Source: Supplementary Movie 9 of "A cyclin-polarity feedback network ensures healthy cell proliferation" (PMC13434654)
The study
The authors work with budding yeast (Saccharomyces cerevisiae) and ask how the G1 cyclin Cln2, cell polarity and cell cycle progression are linked. They use bem1lip cdc24lip cells, in which two activators of the polarity GTPase Cdc42 carry mutations in their membrane lipid-binding sites.

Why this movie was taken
It compares forms of Cln2 in that mutant background. Panel A: bem1lip cdc24lip with normal Cln2; B: with cln2-24A (24 phosphorylation sites changed to alanine, blocking phosphorylation there); C: with cln2-24D (same sites changed to aspartate, imitating phosphorylation). Cells were arrested in G1 with alpha-factor, treated with auxin for the last 30 min to degrade a functional Bem1 copy, then released. White spots are Spc42-GFP, marking spindle pole bodies (SPBs); maximum-intensity projections. The grey cell image appears to be DIC (not stated in the caption). Each panel has its own clock (hours:minutes); all start at 00:00, but the last readings differ (A 03:00, B 02:30, C 04:10). Scale bar 5 µm.

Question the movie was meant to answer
How do the number and spacing of SPBs change over time in each strain, and does the timing depend on the form of Cln2?

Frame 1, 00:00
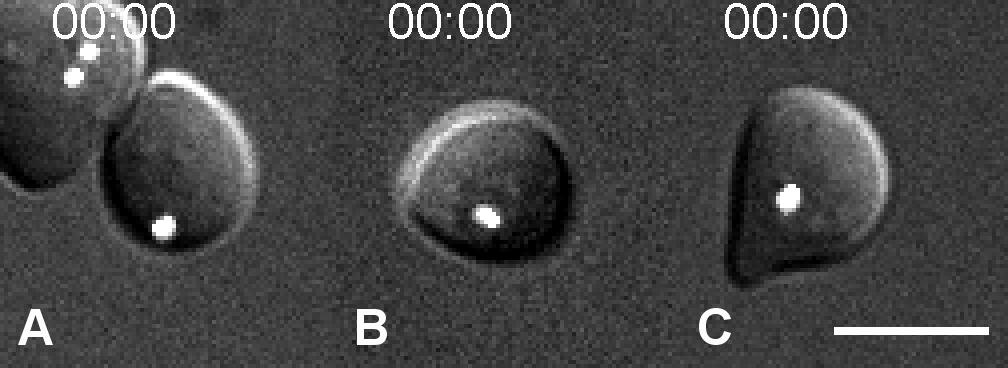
All three focal cells are held in G1, each with a single Spc42-GFP focus, so their spindle pole bodies have not separated. The SPB is the yeast centrosome, embedded in the nuclear envelope. Alpha-factor signalling, through Far1, restrains Cln-Cdk1. After release, Cln1/2-Cdk1 normally drives Start, which promotes SPB duplication and, through Cdc42, bud emergence. Clb-Cdk1 then lets the paired SPBs part and build a short spindle, which anaphase stretches. One focus cannot distinguish an unduplicated SPB from two lying side by side, so separation is the event this assay can time.

Cdc42 is activated by its exchange factor Cdc24, which the scaffold Bem1 binds. Here both have impaired membrane lipid binding, and the functional Bem1 copy has just been targeted for degradation, so polarity should be compromised. The experiment asks whether Cln2's phosphorylation state changes cell cycle timing under that condition.

No focal cell has a clear bud. The cln2-24D cell tapers to a point, probably a mating projection made during pheromone exposure while functional Bem1 remained; the cln2-24A cell is only slightly pointed. Beside the normal-Cln2 cell, a neighbour already has two foci about 1 µm apart, consistent with a short spindle, so it probably escaped or never entered the arrest.

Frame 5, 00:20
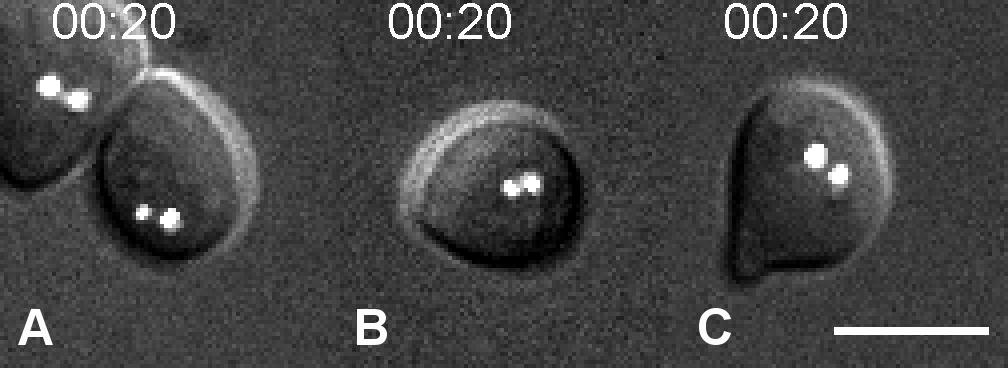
All three focal cells have now parted their duplicated spindle pole bodies. Each keeps one Spc42-GFP focus through 00:15 and has two by 00:20, about 0.7 to 1 µm apart. A single focus just before the split suggests that the poles had already duplicated and lay side by side. In wild-type yeast, Clb-Cdk1 lets the linked poles part and kinesin-5 motors push them into a short spindle (PMC2865516), so these cells have probably passed Start.

None shows a clear bud, although budding normally precedes SPB separation. The nuclear cycle is therefore advancing without visible polarised growth, in all three Cln2 forms.

The shared 00:20 does not show equal timing from release, because the separate clocks were probably aligned to this event: in a companion movie made with the same release protocol, cells part their poles at readings scattered from about 00:45 to 01:20. The useful comparison is what follows.

Before separation, the SPBs of the cln2-24A and cln2-24D cells moved over 1 µm from the pointed end, possibly as pheromone-oriented microtubule attachments loosened. The neighbour's short spindle swivels while its projected spacing varies between about 0.9 and 1.4 µm with no net increase, so it shows no sign of anaphase.

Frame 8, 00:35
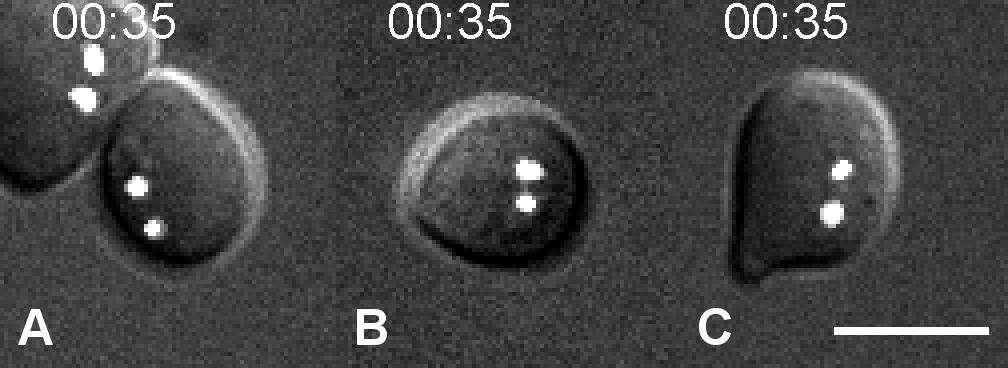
All three focal cells are turning newly separated spindle pole bodies into short, pre-anaphase spindles. The projected distance between the two Spc42-GFP foci grows to about 1.4 to 1.5 µm with normal Cln2 and cln2-24D, and to about 1.1 µm with cln2-24A, where it hardly changes for the first five minutes. In wild-type yeast, kinesin-5 motors push the poles apart while cohesin-linked sister chromatids resist; that balance probably holds here too. The cln2-24A lag is weak evidence for a difference, because a projection shortens a tilted spindle.

The spindles also swivel repeatedly, and none of the cells shows a clear bud. In budded wild-type cells, Kar9- and dynein-dependent microtubule interactions with the bud and neck align the spindle. Without a bud to capture them, astral microtubules probably leave it free to turn.

The neighbour's projected spacing rises to about 1.8 µm and falls back to 1.3 µm; tilting could explain this, and anaphase is still not evident.

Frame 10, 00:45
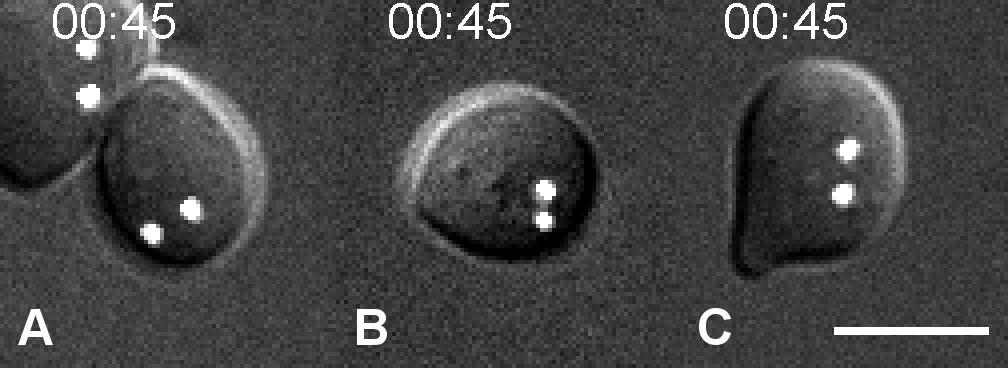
All three focal cells are holding short pre-anaphase spindles, and the form of Cln2 makes no clear difference yet. Spindle pole body spacing stays near 1.4 to 1.6 µm with normal Cln2 and cln2-24D. With cln2-24A it rises to about 1.4 µm at 00:40 and then reads about 1.0 µm. That reversal is most simply explained by the spindle tilting out of the projection plane, so the earlier cln2-24A lag probably does not reflect slower assembly.

In the normal-Cln2 cell, the spindle keeps its length while its axis swings by roughly 65° between 00:40 and 00:45, which suggests astral microtubules are moving it without a stable anchor. Still no cell has a clear bud. In other budding yeast work, unbudded cells delay nuclear division through Swe1, which inhibits Clb-Cdk1. That could contribute here, but only 25 minutes after separation, a normal wait before anaphase is equally plausible.

The neighbour's spacing again rises, to about 1.9 µm, and falls to 1.5 µm, so it shows no sustained anaphase elongation.

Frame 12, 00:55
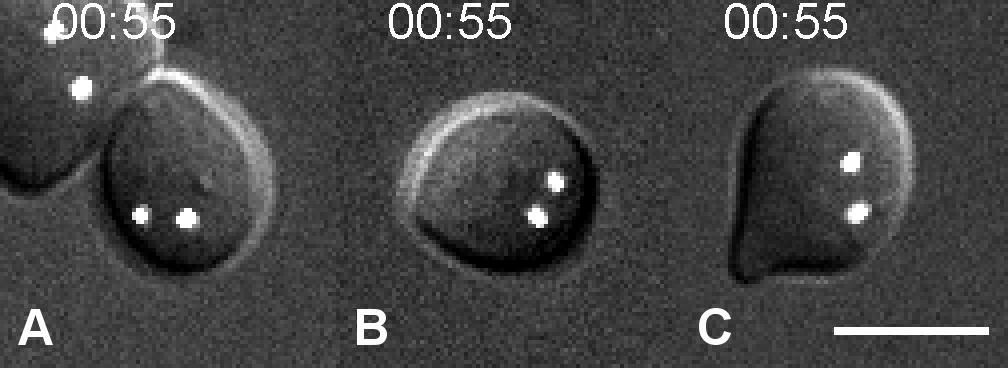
All three focal cells are still maintaining pre-anaphase spindles 35 minutes after their spindle pole bodies parted. The poles stay about 1.5 to 1.6 µm apart with normal Cln2 and cln2-24D. With cln2-24A they are about 1.0 µm apart until 00:50, then 1.3 µm, which stays within that cell's earlier range and fits a tilting spindle. The form of Cln2 therefore makes no visible difference to this stage so far.

The normal-Cln2 spindle swings by nearly 50° in the last five minutes without lengthening. Astral microtubules are probably pushing and pulling on it, while the force balance that sets its length holds. No focal cell shows a clear bud, so the spindle still has no bud neck to align with. This steady length fits either a normal metaphase wait or a checkpoint delay; the frames cannot tell them apart.

The neighbour's spindle turns sharply and reaches about 2.0 µm, barely above its earlier peak, so anaphase onset is possible but not established.

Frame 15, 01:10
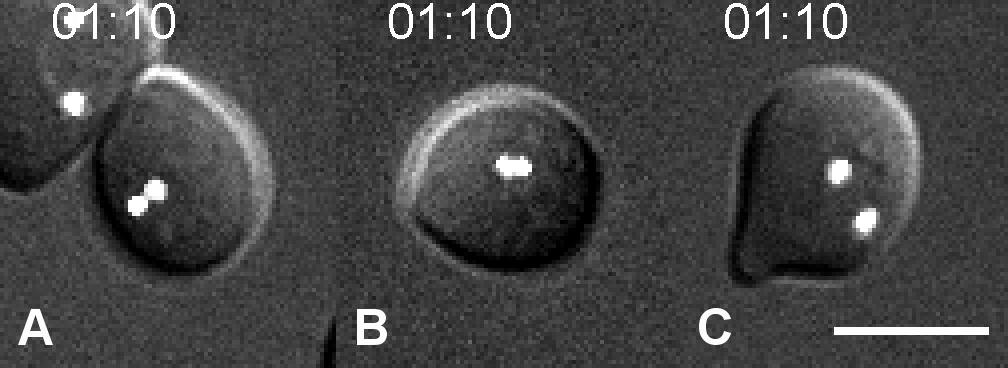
All three focal cells are still in a pre-anaphase state, with short spindles that keep turning and no clear bud to anchor them. Spindle pole bodies sit about 1.65 to 1.75 µm apart at 01:00. The cln2-24A spindle now matches the others, so its earlier short readings were probably tilt. At 01:10, spacing drops to about 0.75 µm with normal Cln2 and 0.6 µm with cln2-24A, while cln2-24D reads about 1.8 µm. Spindles of unchanged length tilting steeply out of the projection plane would explain these drops, fitting their large swings between frames. Spindle collapse is possible but would have to persist. The form of Cln2 still shows no clear effect on timing.

The neighbour's pole spacing grows from about 2.0 to 2.5, then 2.7 µm, its first sustained increase. It may be entering anaphase, when cohesin cleavage lets the spindle stretch, but the elongation is still modest.

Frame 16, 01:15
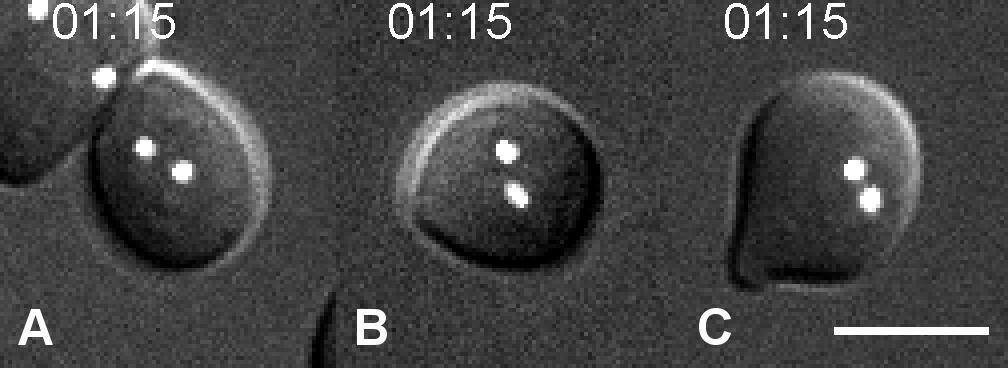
The normal-Cln2 and cln2-24A cells still hold intact pre-anaphase spindles. Their spindle pole bodies, 0.75 and 0.6 µm apart five minutes ago, are back to about 1.4 µm, so the earlier drops were most likely tilt, not collapse. Now the cln2-24D spacing falls from 1.8 to about 1.1 µm along nearly the same axis, again as expected if one end dips out of the projection plane.

In the normal-Cln2 cell, both poles shift together by more than 1 µm toward the cell centre as the spindle axis swings by roughly 75°. Astral microtubules are probably moving the whole nucleus, still without a clear bud to anchor it. None of the focal spindles is elongating, 55 minutes after pole separation, and Cln2 form still makes no clear difference.

The neighbour's poles reach at least 3 µm apart, with one near the edge of view. This third consecutive increase makes anaphase more likely there.

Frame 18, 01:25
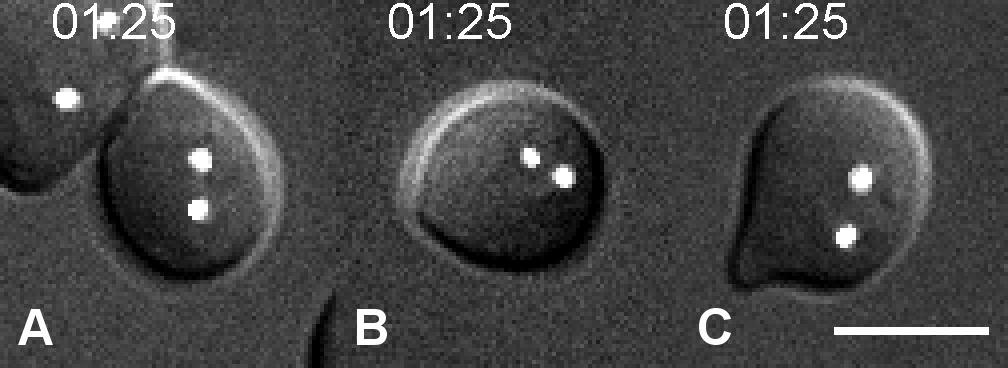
All three focal cells are still pre-anaphase 65 minutes after pole separation, and astral microtubule forces are probably moving their unanchored spindles. The cln2-24D poles recover from 1.1 to 1.7 and then 1.9 µm apart, which supports tilt as the cause of their earlier short reading. That is only slightly above the previous peak, so it may just be a flatter view rather than anaphase onset. Normal Cln2 reads 1.4, 1.7 and then 1.6 µm, and cln2-24A 1.5, 1.5 and then 1.3 µm.

Each spindle turns steadily one way, by roughly 40 to 60° in ten minutes, and the cln2-24A spindle also travels about 1 µm farther from the pointed end. The cln2-24D outline becomes indented beside its old projection, but rolling or a focus change could explain this; no clear bud has formed. Cln2 form still shows no clear timing effect.

The neighbour's spacing falls from 3.1 to about 1.9 µm and returns to 2.8 µm. Tilt of a long spindle fits, but my case for anaphase there is weaker than the steady rise suggested.

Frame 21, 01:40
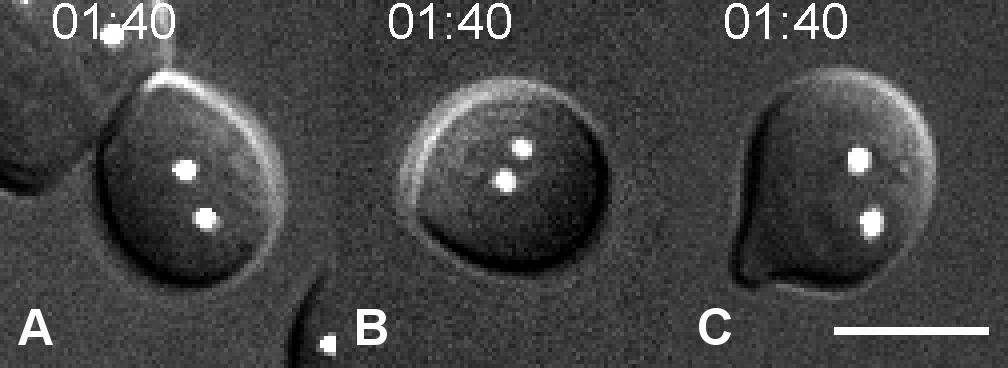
The three focal cells still have short spindles 80 minutes after their poles parted, but the spindles now reach new projected maxima. With normal Cln2 the pole spacing reads 2.2, 2.0 and then 1.7 µm; with cln2-24A it reads 2.1, 2.4 and then 1.2 µm; and with cln2-24D it reads 1.5, 1.7 and then 2.1 µm. Because tilt can only shorten a projection, these peaks set minimum lengths, so the spindles may have stretched slightly or simply lain flatter. None shows the sustained, several-micrometre elongation typical of yeast anaphase.

The cln2-24A drop coincides with a turn of nearly 90° in five minutes, so a spindle swinging out of plane is likelier than collapse. That spindle has also moved back toward the cell centre, reversing its earlier drift, which fits astral microtubules pushing it about without an anchor. No clear bud has formed, and Cln2 form still shows no consistent timing effect.

The neighbour's poles remain about 2.5 to 3 µm apart, so anaphase there remains unresolved.

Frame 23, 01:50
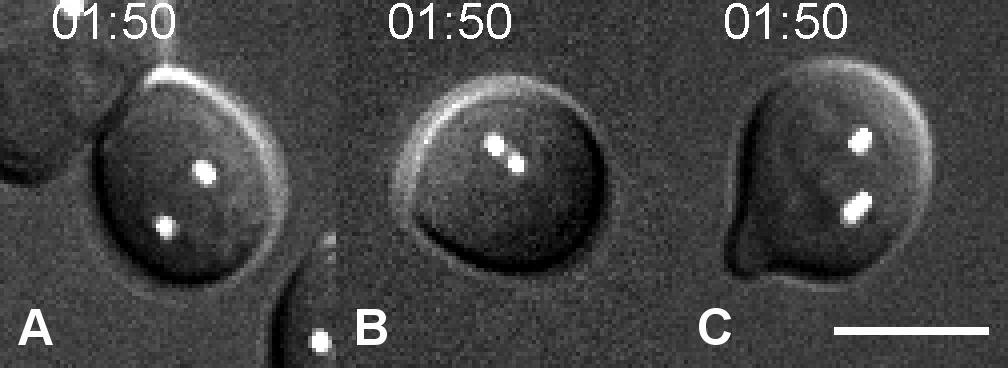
All three focal cells still carry short pre-anaphase spindles 90 minutes after pole separation, and astral microtubules probably keep swinging them, because no clear bud has formed to anchor them. With normal Cln2, the pole spacing reads 1.7, 1.8 and then 2.2 µm, while the axis turns by about 90° in the last five minutes. The cln2-24A spindle makes its own turn of roughly 90° earlier, by 01:45, when it reads 1.6 µm; it then reads only 0.9 µm with little further rotation in view. Steep tilt explains this better than collapse, given its earlier recoveries. The cln2-24D spindle turns much less and reads 2.1, 1.9 and then 2.2 µm. These small new highs may mean slight stretching or flatter views, but none is anaphase-scale elongation. Cln2 form still shows no consistent timing effect.

One cln2-24D pole looks elongated, most likely because it moved during imaging, since one cln2-24A pole did so briefly at 01:45.

The neighbour shows two foci only 0.8 to 0.9 µm apart at 01:45, then one at the edge of view. This weakens the anaphase reading further, though a pole may have left view.

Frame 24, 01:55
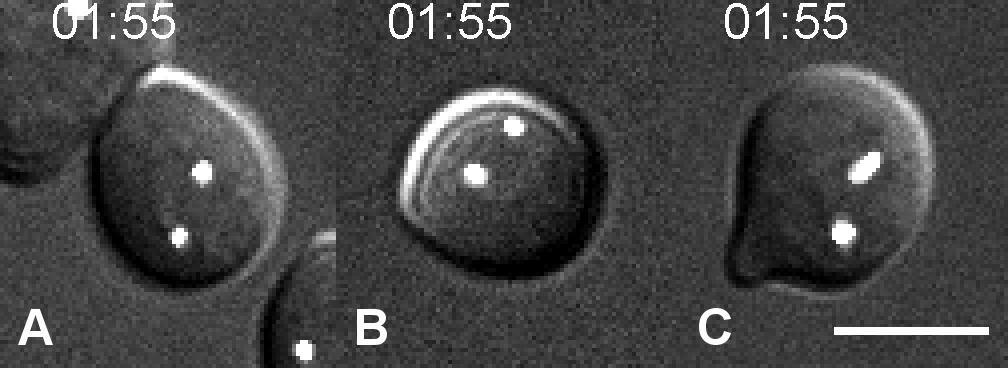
All three focal cells still hold pre-anaphase spindles 95 minutes after their poles parted, and the cln2-24A cell again shows that its short readings come from tilt. Its spindle pole bodies go from 0.9 back to about 2.0 µm apart while the axis turns by nearly 90°, so the spindle did not collapse; the rebound stays below its earlier 2.4 µm and is not anaphase elongation. Its outline also changes, so a roll of the whole cell or a focus shift may contribute to the turn.

With normal Cln2 and cln2-24D, the spacing stays at about 2.2 µm. The cln2-24D spindle shifts as a unit by nearly 1 µm toward the side bearing the old projection, which fits astral microtubules moving the nucleus. Its elongated-looking focus is now the other pole, supporting movement during imaging over a lasting change in the pole itself.

No clear bud has formed, and Cln2 form still shows no consistent timing effect.

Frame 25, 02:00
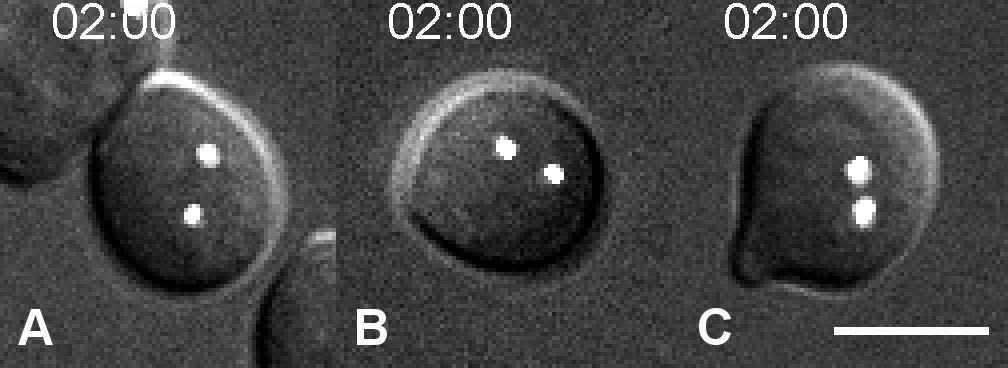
All three focal cells remain pre-anaphase 100 minutes after their poles parted, which now favours a real delay over the normal wait I considered equally plausible at 00:45; in a companion movie from the same study, a budding wild-type cell released in the same way elongated its spindle about 50 minutes after its poles parted. Swe1 inhibition of Clb-Cdk1 in unbudded cells is a plausible cause, because that checkpoint is reported to delay metaphase, through reduced APC activity, as well as mitotic entry (PMC7876276), but this movie does not test it. The delay is common to all three Cln2 forms.

The spindles are still being moved, probably by astral microtubules. Pole spacing falls from 2.2 to 2.0 µm with normal Cln2, from about 2.0 to 1.75 µm with cln2-24A, and from 2.2 to 1.4 µm with cln2-24D; tilt remains the simplest explanation. The cln2-24A spindle turns by about 80° and travels over 1 µm away from the pointed end, though a focus change or cell roll may contribute.

The elongated cln2-24D pole is compact again, supporting motion during imaging. No focal cell has a clear bud.

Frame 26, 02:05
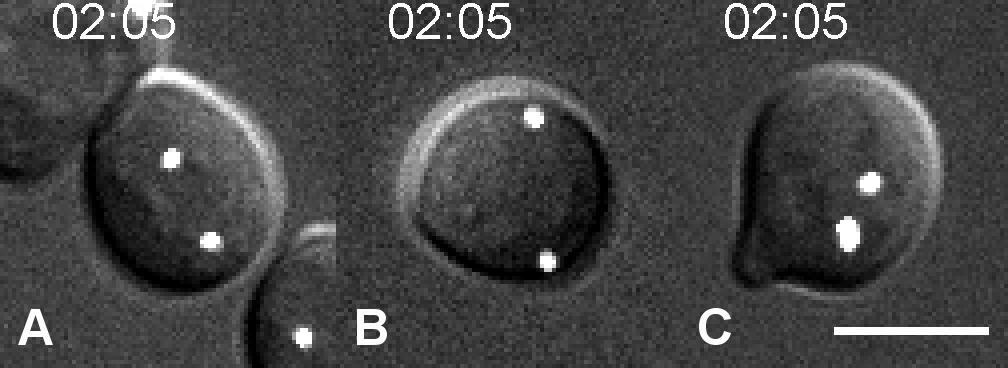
The cln2-24A cell has entered anaphase, 105 minutes after its spindle pole bodies parted. Its poles jump from about 1.75 to 4.7 µm apart and now lie near opposite sides of the cell. Tilt can only shorten a projection, and the earlier peak was 2.4 µm, so this is true elongation. In wild-type yeast, APC-Cdc20 frees separase to cleave cohesin, and midzone motors then slide the spindle halves apart; that probably happens here too. Whatever delayed this cell was therefore not permanent. With no clear bud, both chromosome sets are probably being separated inside the mother.

The normal-Cln2 poles reach about 2.9 µm, well above their 2.2 µm maximum, so anaphase may be starting, but the rise must persist. The cln2-24D spindle reads about 1.8 µm, within its pre-anaphase range; one stretched focus again suggests movement during imaging.

This is the first clear divergence between the focal cells, but one cell per strain cannot tie it to Cln2 form, especially if the clocks were aligned to pole separation.

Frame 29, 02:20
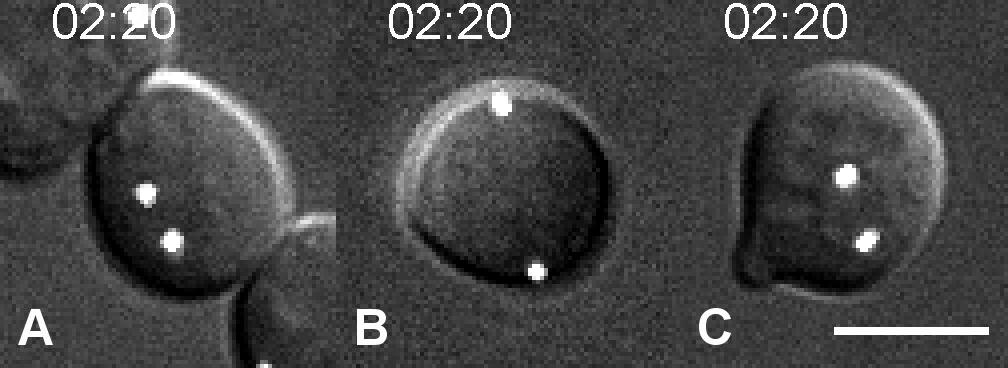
The cln2-24A cell has completed most of its visible anaphase elongation inside the unbudded mother. Its poles go from 4.7 to 5.6 µm apart by 02:10, then stay at 5.6 to 5.7 µm, each close to the cortex of a cell roughly 6.5 µm across. The cell boundary is probably limiting further separation, although spindle disassembly after mitotic exit could also stop it, and microtubules are not labelled. Each pole remains a single focus, so no new SPB separation is visible.

With normal Cln2, the 2.9 µm reading does not persist: spacing returns to 2.0, 2.15 and then 1.8 µm, so the possible anaphase start I raised is not supported. That spindle may have briefly stretched, or a slightly longer spindle may now be tilted. The cln2-24D poles read 0.9, 2.5 and then 2.3 µm, again without sustained elongation.

Both cells therefore remain apparently pre-anaphase two hours after pole separation, so the divergence persists, but still in one cell per strain.

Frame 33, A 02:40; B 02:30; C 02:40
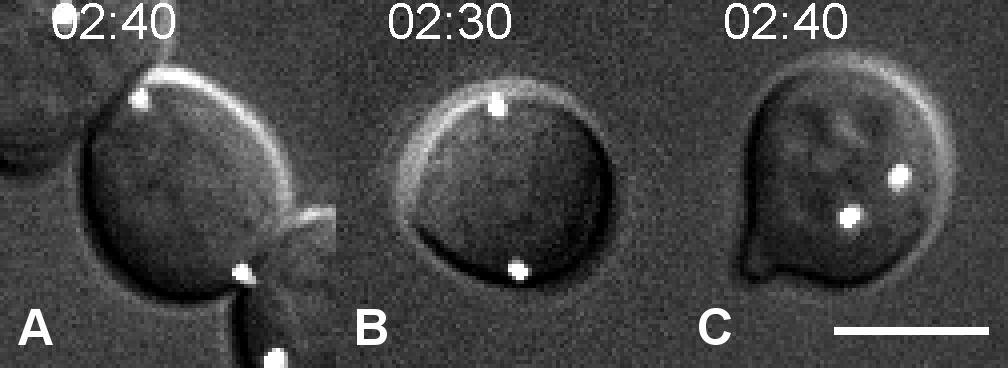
The normal-Cln2 cell has now entered anaphase, 140 minutes after its spindle pole bodies parted. Its projected spacing reads 1.3 µm, falls to 0.7 µm, recovers to 2.7 µm at 02:35, then jumps to about 6.5 µm by 02:40, with a pole near each end of the cell. Tilt cannot produce that length. The lower pole lies at the contact with a neighbour, but the simultaneous loss of both central foci supports assigning the pair to this cell. Midzone motors are probably driving the poles apart, possibly guided by the cell's long axis, since no clear bud has formed.

The cln2-24A poles hold at 5.3 to 5.4 µm, each still a single focus, until that panel's clock stops at 02:30; its later stillness carries no biological information.

The cln2-24D spindle keeps turning while reading about 2.5, 2.4, 2.7 and 2.1 µm, so it remains apparently pre-anaphase. The order is now cln2-24A, normal Cln2, with cln2-24D still waiting. That fits phosphorylation-mimicking Cln2 prolonging the delay, but each form is represented by one cell.

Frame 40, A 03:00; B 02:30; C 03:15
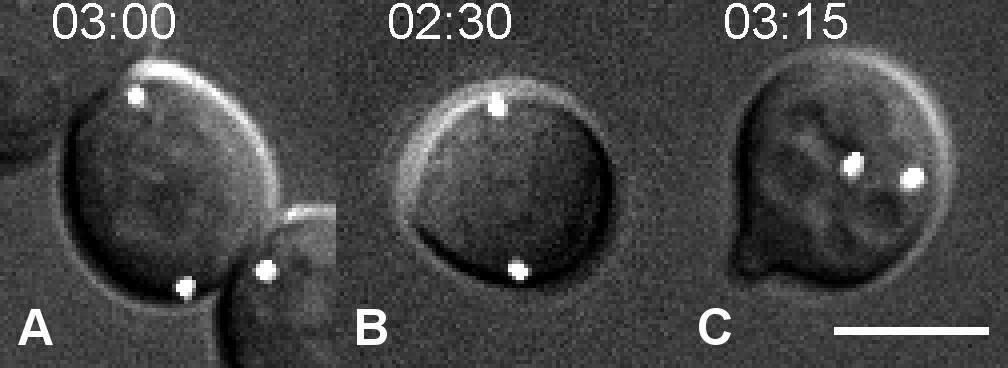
The cln2-24D cell is still holding its spindle before anaphase 175 minutes after its poles parted, already 35 minutes longer than the normal-Cln2 cell waited. Its pole spacing rises from 2.1 to 2.7 and then a new maximum of about 3.1 µm at 02:50, then reads 2.8, 2.1, 2.9, 1.4 and 2.0 µm as the axis keeps turning, so tilt again explains the drops. Its projected peaks have crept up from 2.2 µm at 01:50, which suggests that the spindle is slowly lengthening, probably while sister chromatids remain linked. No clear bud has formed.

The normal-Cln2 poles stay about 6.0 to 6.4 µm apart until that panel's clock stops at 03:00. The lower pole slides over 1 µm along the cortex and is now clearly separate from the neighbour's focus, confirming that this cell divided its poles within the mother. Each pole remains one focus.

The ordering still fits a longer delay with phosphorylation-mimicking Cln2, but one cell per form cannot establish it.

